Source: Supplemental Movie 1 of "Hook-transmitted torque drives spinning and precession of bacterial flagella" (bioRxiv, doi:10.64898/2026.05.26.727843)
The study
The authors ask how torque from the rotary motor passes through the hook, a short flexible joint (about 60 nm), to the flagellum or to a load attached to it. They combine a mechanical model with microscopy of bacteria (apparently E. coli; strain not given in the text available) stuck to a coverglass.

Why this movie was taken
It compiles clips of different loads on a motor, introduced by title cards. The loads are a fluorescently stained flagellum on an adhering cell; a pair of fused 1 µm polystyrene beads on a sticky flagellum; a bead pair on a short flagellar stub; and single spherical beads (1.6 µm in the main bead experiments) whose surface imperfections reveal their orientation. Single beads are shown free and held by an optical trap, which confines position but still permits rotation about the bead centre. The last usable frame is labelled 'Trap on', speed 1/4, scale bar 1 µm. The exact clip order and real times are not known.

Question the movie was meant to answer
How does each load move and turn when driven by the motor, and does this depend on the load, its attachment or the trap?

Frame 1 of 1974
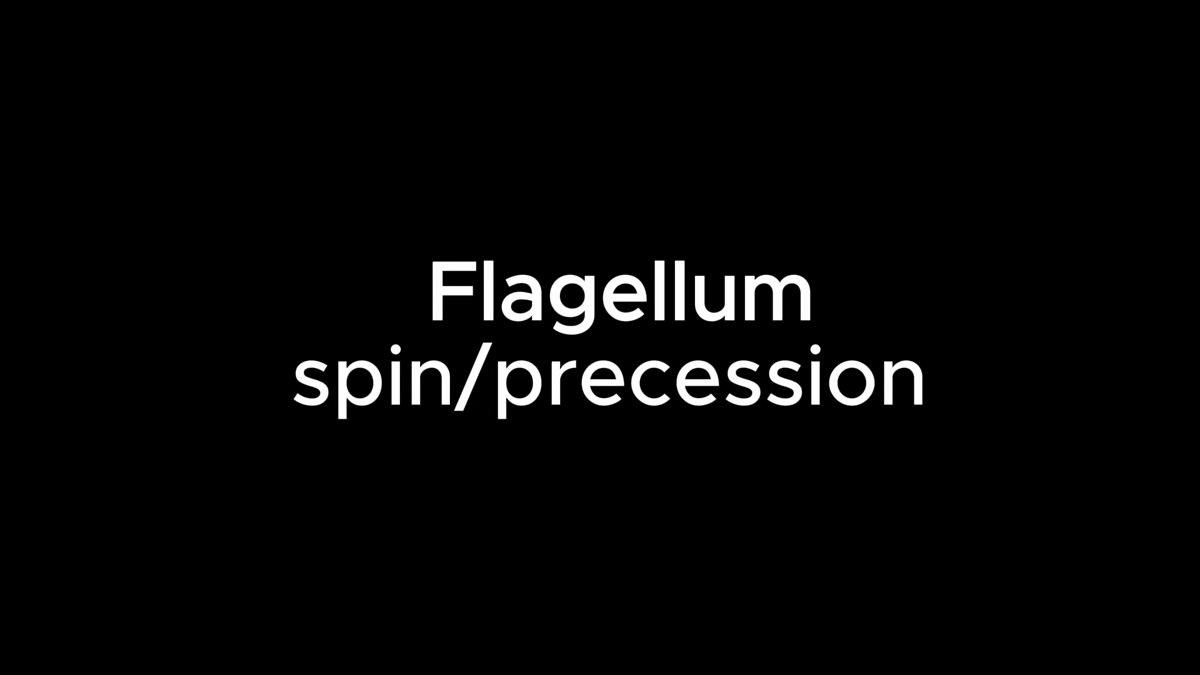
The bacterial flagellar motor is a rotary machine set in the cell envelope. In *E. coli*, as known from other work, protons flowing inward through the MotA/MotB stator units, which are anchored to the cell wall, drive the rotor and its rod. The rod turns the hook, a curved tube of FlgE protein about 60 nm long, and the hook turns the helical flagellin filament. The hook bends easily yet carries twist, so it is usually likened to a universal joint: it lets a filament point away from the motor axis and still rotate, which is how several filaments can gather into one bundle behind a swimming cell.

A load on such a joint can move in two ways. It can spin about its own long axis, or that axis can precess, sweeping a cone around the motor axis. The balance probably depends on hook stiffness, viscous drag and how the load is attached. Here the cell body is stuck to glass, so the motor's rotation should appear in the load instead.

No cell is visible yet. The title card, "Flagellum spin/precession", announces the natural load, a stained filament, and names both motions, but the motor's speed, direction and activity cannot be judged from it.

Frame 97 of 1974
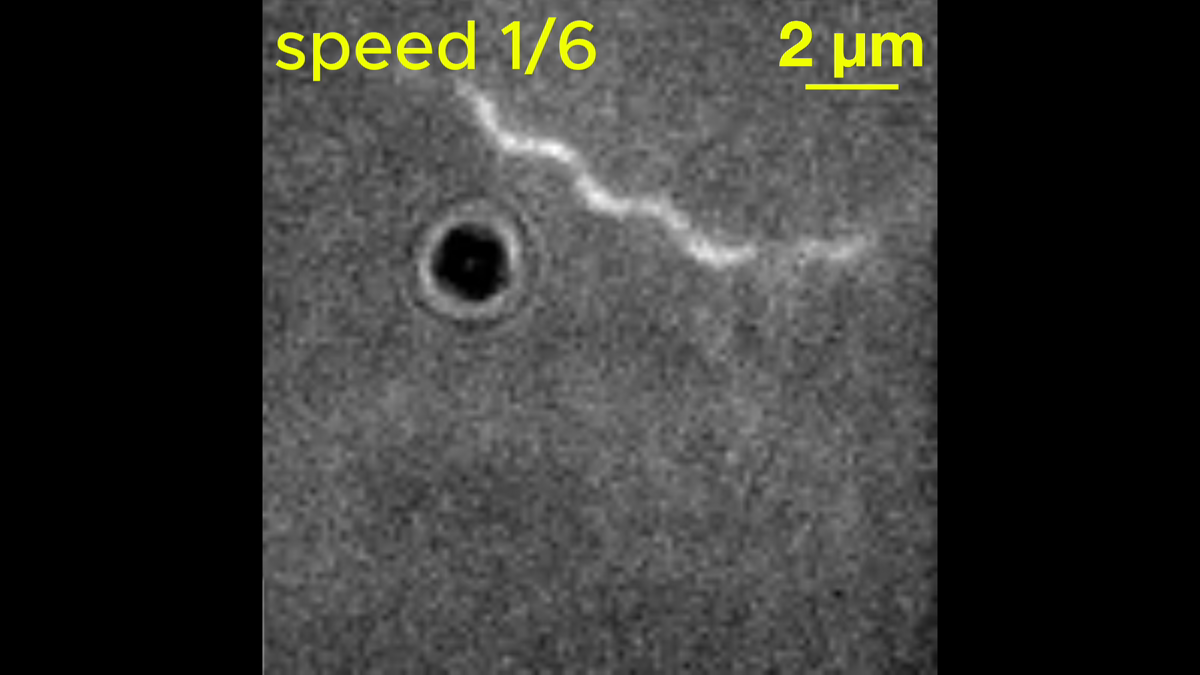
The cell's rotary output now has a visible load: stained flagellar filament, a long arm of about 7 µm in projection and a shorter arm beyond a faint gap, both far longer than the hook that drives them. Flagellin subunits have assembled into a regular helix, seen on the long arm as waves repeating roughly every 2.5 µm. That is close to the "normal" waveform known from *E. coli*, which spinning converts into thrust, though a flat projection cannot give its handedness. The gap could be where one filament leaves focus, or the place where two filaments have their bases.

The cell body and hook cannot be identified, so it is unclear which end is driven. The dark, ringed disc nearby, about 1.7 µm across, looks more like a bead than a cell, and the filament does not visibly touch it.

One still cannot separate the two motions: spin would make the waves travel along the filament, while precession would swing its whole axis. Playback is slowed sixfold, so any rotation is really six times faster than it will appear.

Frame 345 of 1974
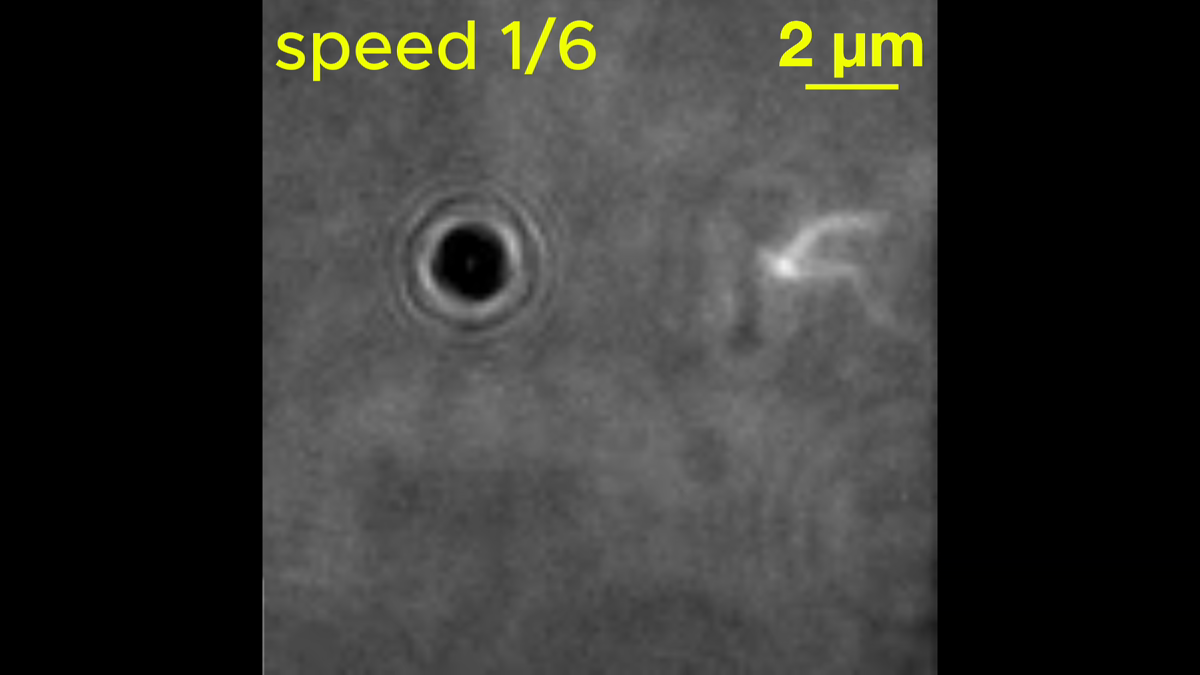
The stained flagellum is precessing: its long arm sweeps steadily in one direction, about half a turn counterclockwise as viewed, around a pivot that stays nearly fixed. It goes from lying above the bead, past it, through pointing straight away, to folding over on the far side of the pivot as a thin branch below the short arm. A motor turning a filament held at an angle through a bent hook would do this, whereas thermal wobble would probably reverse. The bead stays put, so it is not this filament's load.

The filament is almost certainly spinning as well. While the arm swings only a few degrees between views, its helical waves jump along it, at times so far that crests stand where troughs were. A helix turning about its own axis does this, and bending in the flow alone would not. The jumps are too large to give the sense or the rate, except that spin is much faster than the sweep.

The pivot lies in the gap between the arms, beside a faint dark shape that may be the cell. The short arm does not sweep, though its waves also shift from view to view, so it is probably a second, spinning filament on the same cell.

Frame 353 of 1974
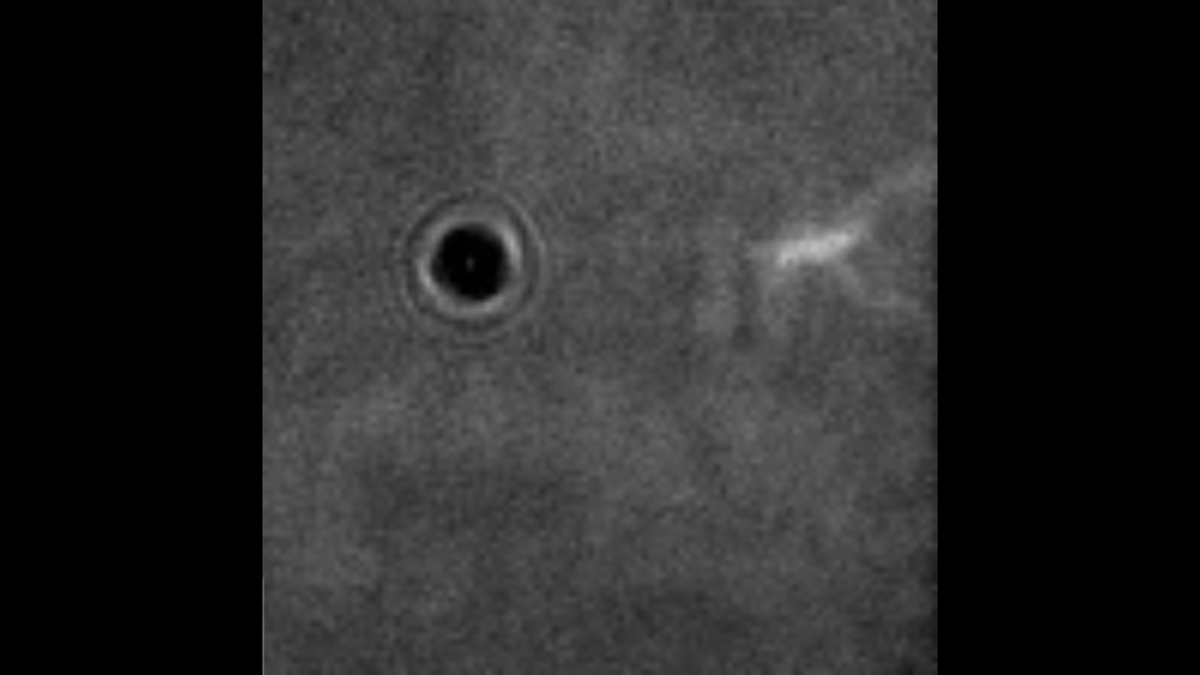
The two stained arms now lie over each other for roughly 1.8 µm from the pivot and then diverge, one outward and upward, the other as a fainter branch below. The upper one is the short arm that never swept; the faint lower one is the long arm, nearing the end of its half turn and largely out of focus. A flagellin filament grows as an unbranched tube, so this fork favours two filaments with bases close together. Nearby filaments on one cell can wrap into a bundle, as known from swimming *E. coli*, but simple crossing explains this overlap equally well.

The upper arm can now be followed faintly to the edge of the field, so much of its changing length is a matter of focus.

The pivot and the bead have hardly moved, so this is the same cell. The pose has changed since the previous view, but no more than it had been changing between views all along, as expected of spinning helices; the labels disappear only because the clip is ending. The motor is therefore still turning, with no sign of a stop.

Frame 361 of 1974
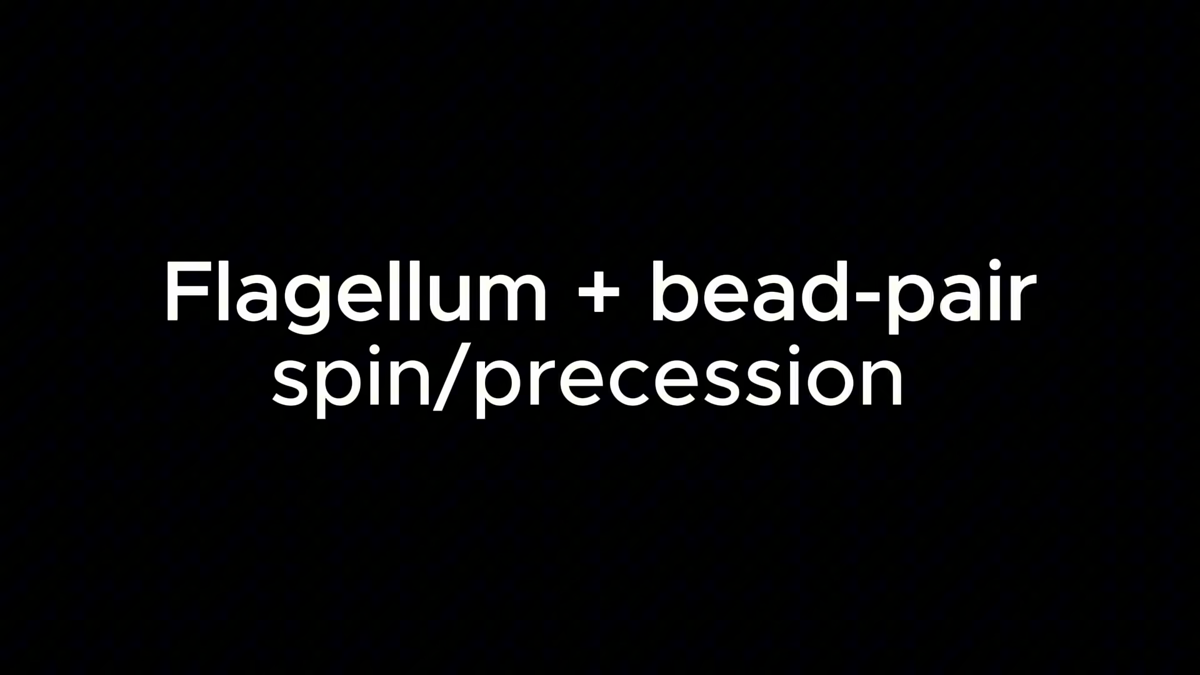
The two stained arms come apart again just before the clip fades out. They had overlapped for almost 2 µm, but now part close to the pivot, the upper one arching outward and the lower one running away below it. They had been meeting and parting like this from view to view before, so it is best read as the waves of two spinning helices passing each other, not as the opening of a wrapped bundle. The movement is too brief to give its direction, and the fading hides the faint outer parts, so the upper arm's apparent shortening means little.

The next clip, announced as "Flagellum + bead-pair", keeps the biological drive but adds two fused beads to a sticky flagellum. Sticky filaments, as used in other motor work, bind polystyrene directly. The pair adds viscous drag and, unlike a smooth sphere, has a visible long axis, so its turning can be told from its orbiting. No bead pair is visible yet, so the motor's response to this load is unknown.

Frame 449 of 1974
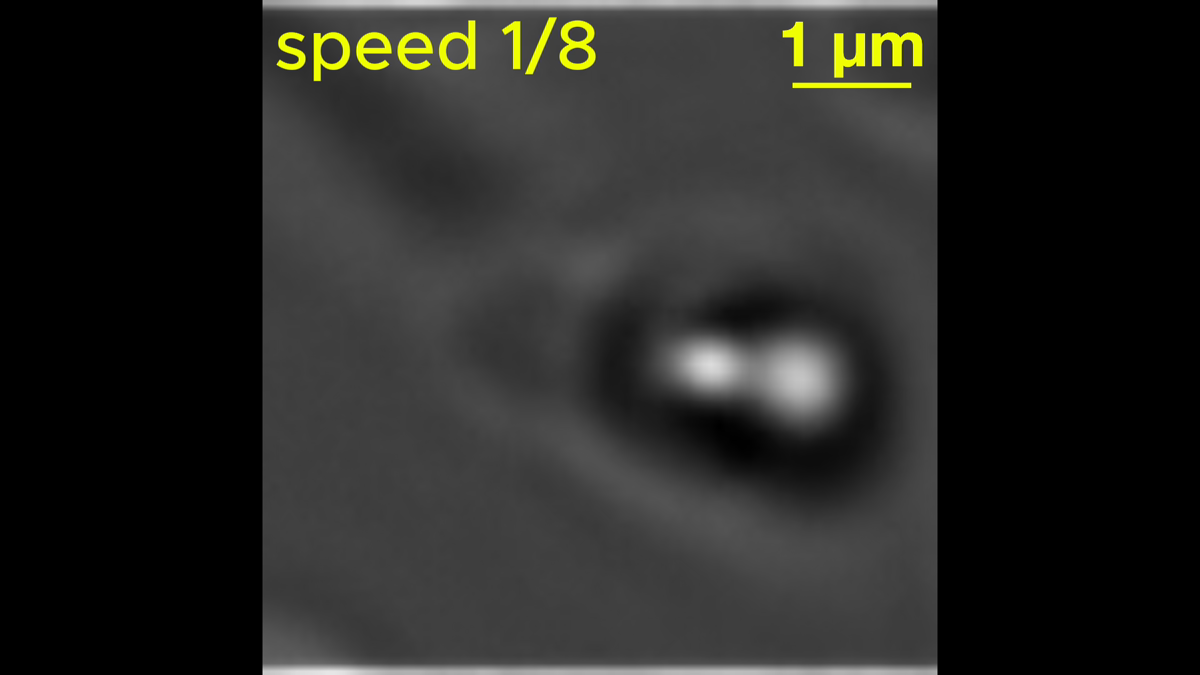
The motor's load is now a pair of fused beads, presumably held by a sticky flagellum that cannot be seen here. From other *E. coli* work, micron-sized beads put the motor in its slow, high-torque regime, where added drag favours recruitment of more stator units, so this pair probably demands near-maximal torque through the hook.

The pair appears to be tilted out of the image plane. Its bright centres lie only about 0.8 µm apart, less than the 1 µm expected for touching beads, and one is small and sharp while the other is broad and diffuse, as if at different heights. Deep fusion or unequal beads could also contribute. A tilted axis is what a bent hook or flagellum would allow, but the attachment point is hidden.

The faint dark elongated shape nearby may be the cell, though it is too blurred to be sure. With only one pose, neither spin nor precession can yet be claimed.

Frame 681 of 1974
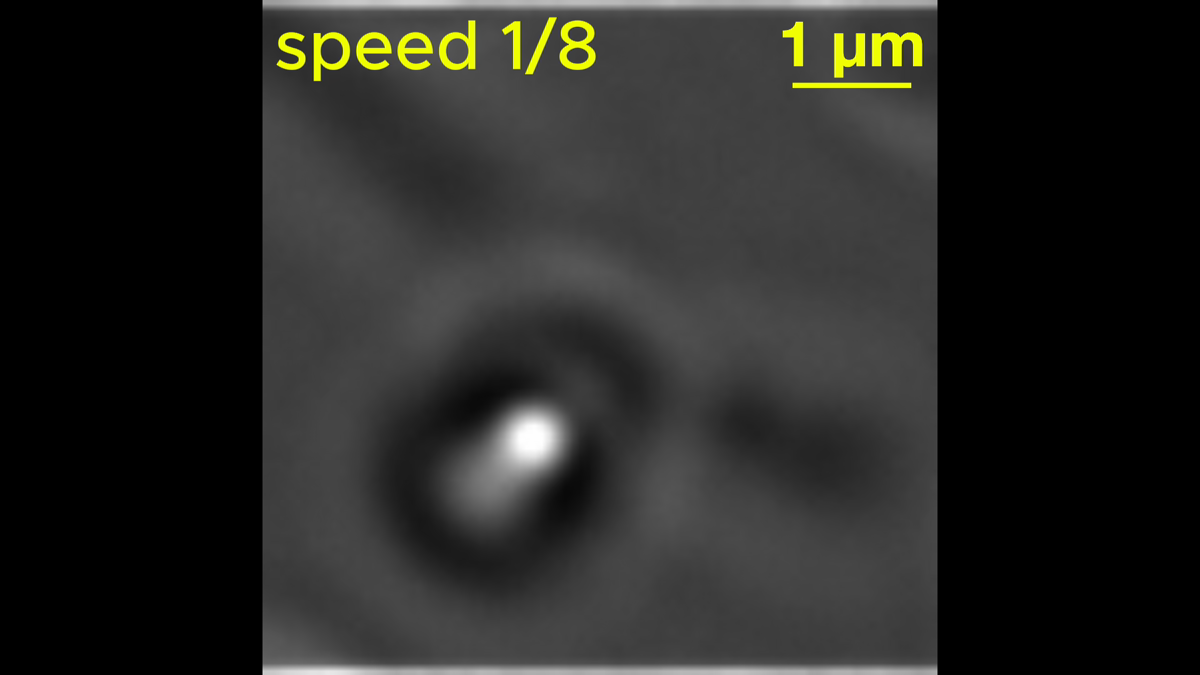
The motor is now carrying the bead pair bodily around the stuck cell, and the pair spins as it goes. It makes about one and three-quarter counterclockwise turns in small, even steps, with no gaps large enough to hide extra ones, staying about 1.6 µm from a point over the faint elongated shape now uncovered beneath it, probably the cell body. Its long axis stays roughly radial, as if the pair were the end of a tether that is flexible near its base.

On top of this slow precession there is a much quicker, regular wobble. The long axis rocks by tens of degrees, the projected spacing opens and closes between about 1.0 and 0.5 µm, and one bead and then the other comes into focus, with a cycle that repeats about eleven times per orbit. Thermal nodding would not keep such a beat, so this is best read as the pair spinning about its own slightly misaligned axis. The link is thus passing on two rotations at once, spin being the faster because turning about the long axis meets much less drag than sweeping the whole pair round.

The beads look bright over most of the orbit but dark-centred on one side, on both visits. The pair therefore rides at a different height there, as a tilted orbit over a curved cell would give.

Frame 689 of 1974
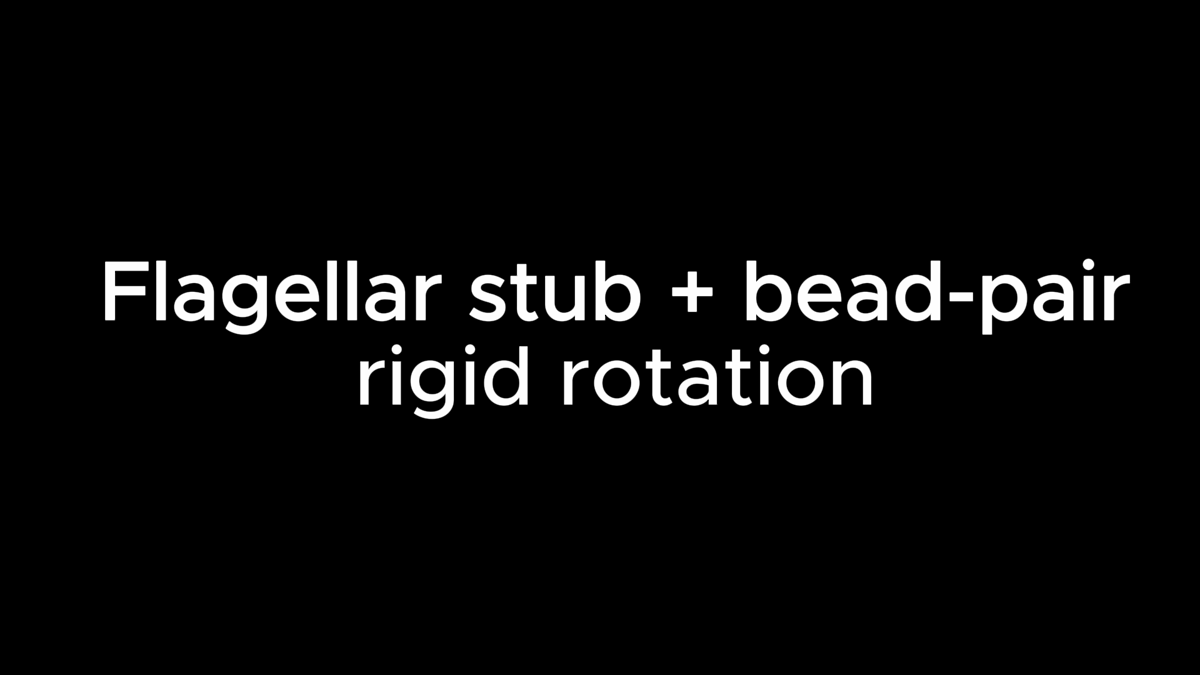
Just before the clip ends, the motor is still carrying the bead pair around the cell in the same counterclockwise sense. The pair shifts about 0.3 µm and its long axis turns by only about 10°, yet the projected bead spacing grows from roughly 0.55 to 0.8 µm. The pair therefore tilts back toward the image plane faster than it advances in orbit, which is one more step of the quick wobble already seen and fits a load spinning relative to its precession; the dimming is only the fade.

The next load, "Flagellar stub + bead-pair", removes most of the filament, leaving the hook and a short stub as the link. The authors call its motion "rigid rotation", which would mean that spin and precession are locked at one rate. If so, the pair should repeat the same tilt and keep the same side inward at each orbital position. Whether the shortened link does this cannot yet be seen.

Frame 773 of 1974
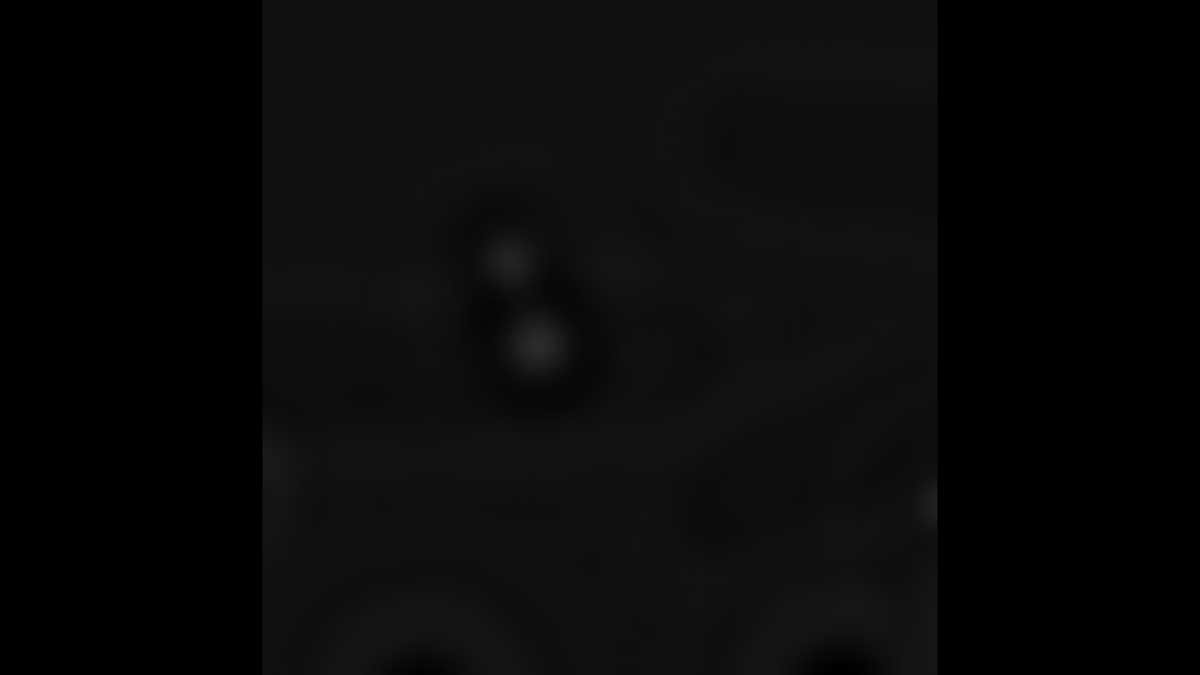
The short flagellar stub now appears to hold its bead pair directly over a stuck cell, whereas the longer sticky filament carried its pair about 1.5 µm from the pivot. This fits a link too short to give the beads much reach, although one pose cannot show where the rotation axis lies. The cell is the faint rod beneath the pair. Its near pole lies just over two bead spacings away, so the motor is probably on the side of the body, as expected for *E. coli*, whose flagella emerge all over the cell. Neighbouring rods look like other adhering cells and could serve as fixed landmarks.

Both beads show compact bright centres, the lower one larger and brighter. They probably sit at slightly different heights, so the pair may be modestly tilted, though unequal beads would look similar. The clip is only fading in, so neither motor rotation nor rigid locking of spin to precession has been shown yet.

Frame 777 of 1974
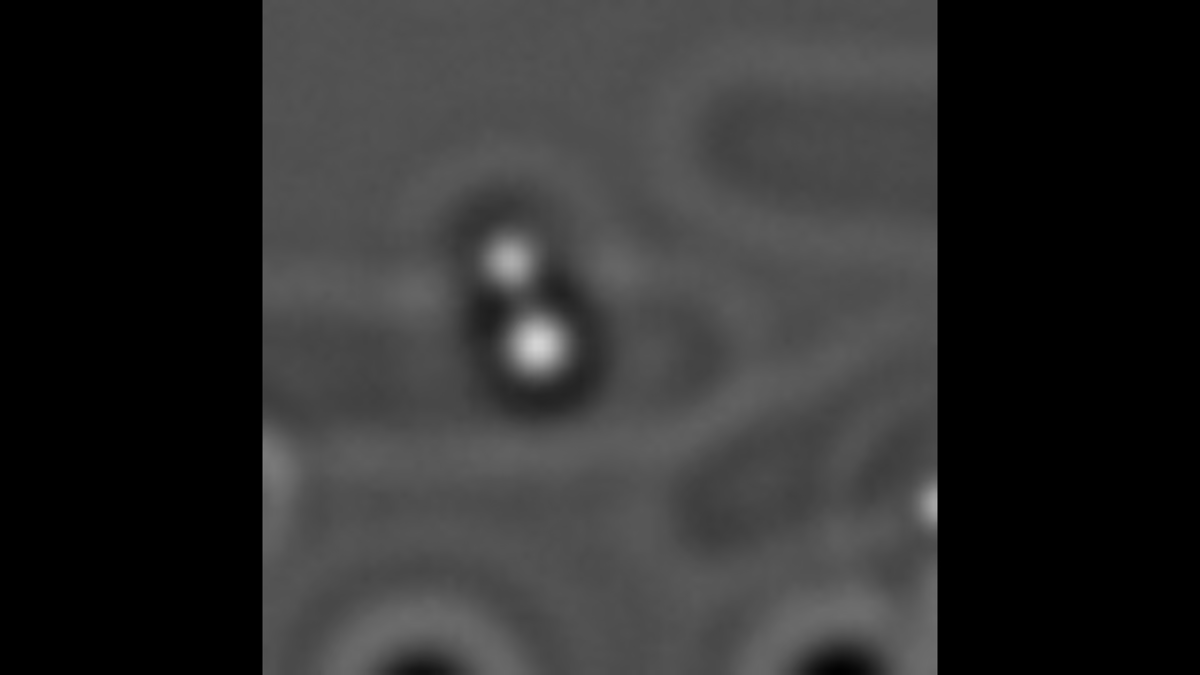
The motor shows no resolved turn of its load over these few frames. Both beads keep the same positions, spacing and axis, and the cells around them stay put while the clip finishes fading in. This should not be read as a stalled or paused motor: the interval is very short, and the fade may be running over a held image.

The pose is still a useful reference for testing rigid rotation. The pair lies over the cell body with its long axis steeply across the rod, and the bead nearer the cell's midline is larger and brighter. If the short stub and hook lock the load's spin to its precession, this bead should keep its place relative to the rotation axis and the same look should return after each turn. Where that axis lies, and whether the stub really behaves this way, cannot yet be seen.

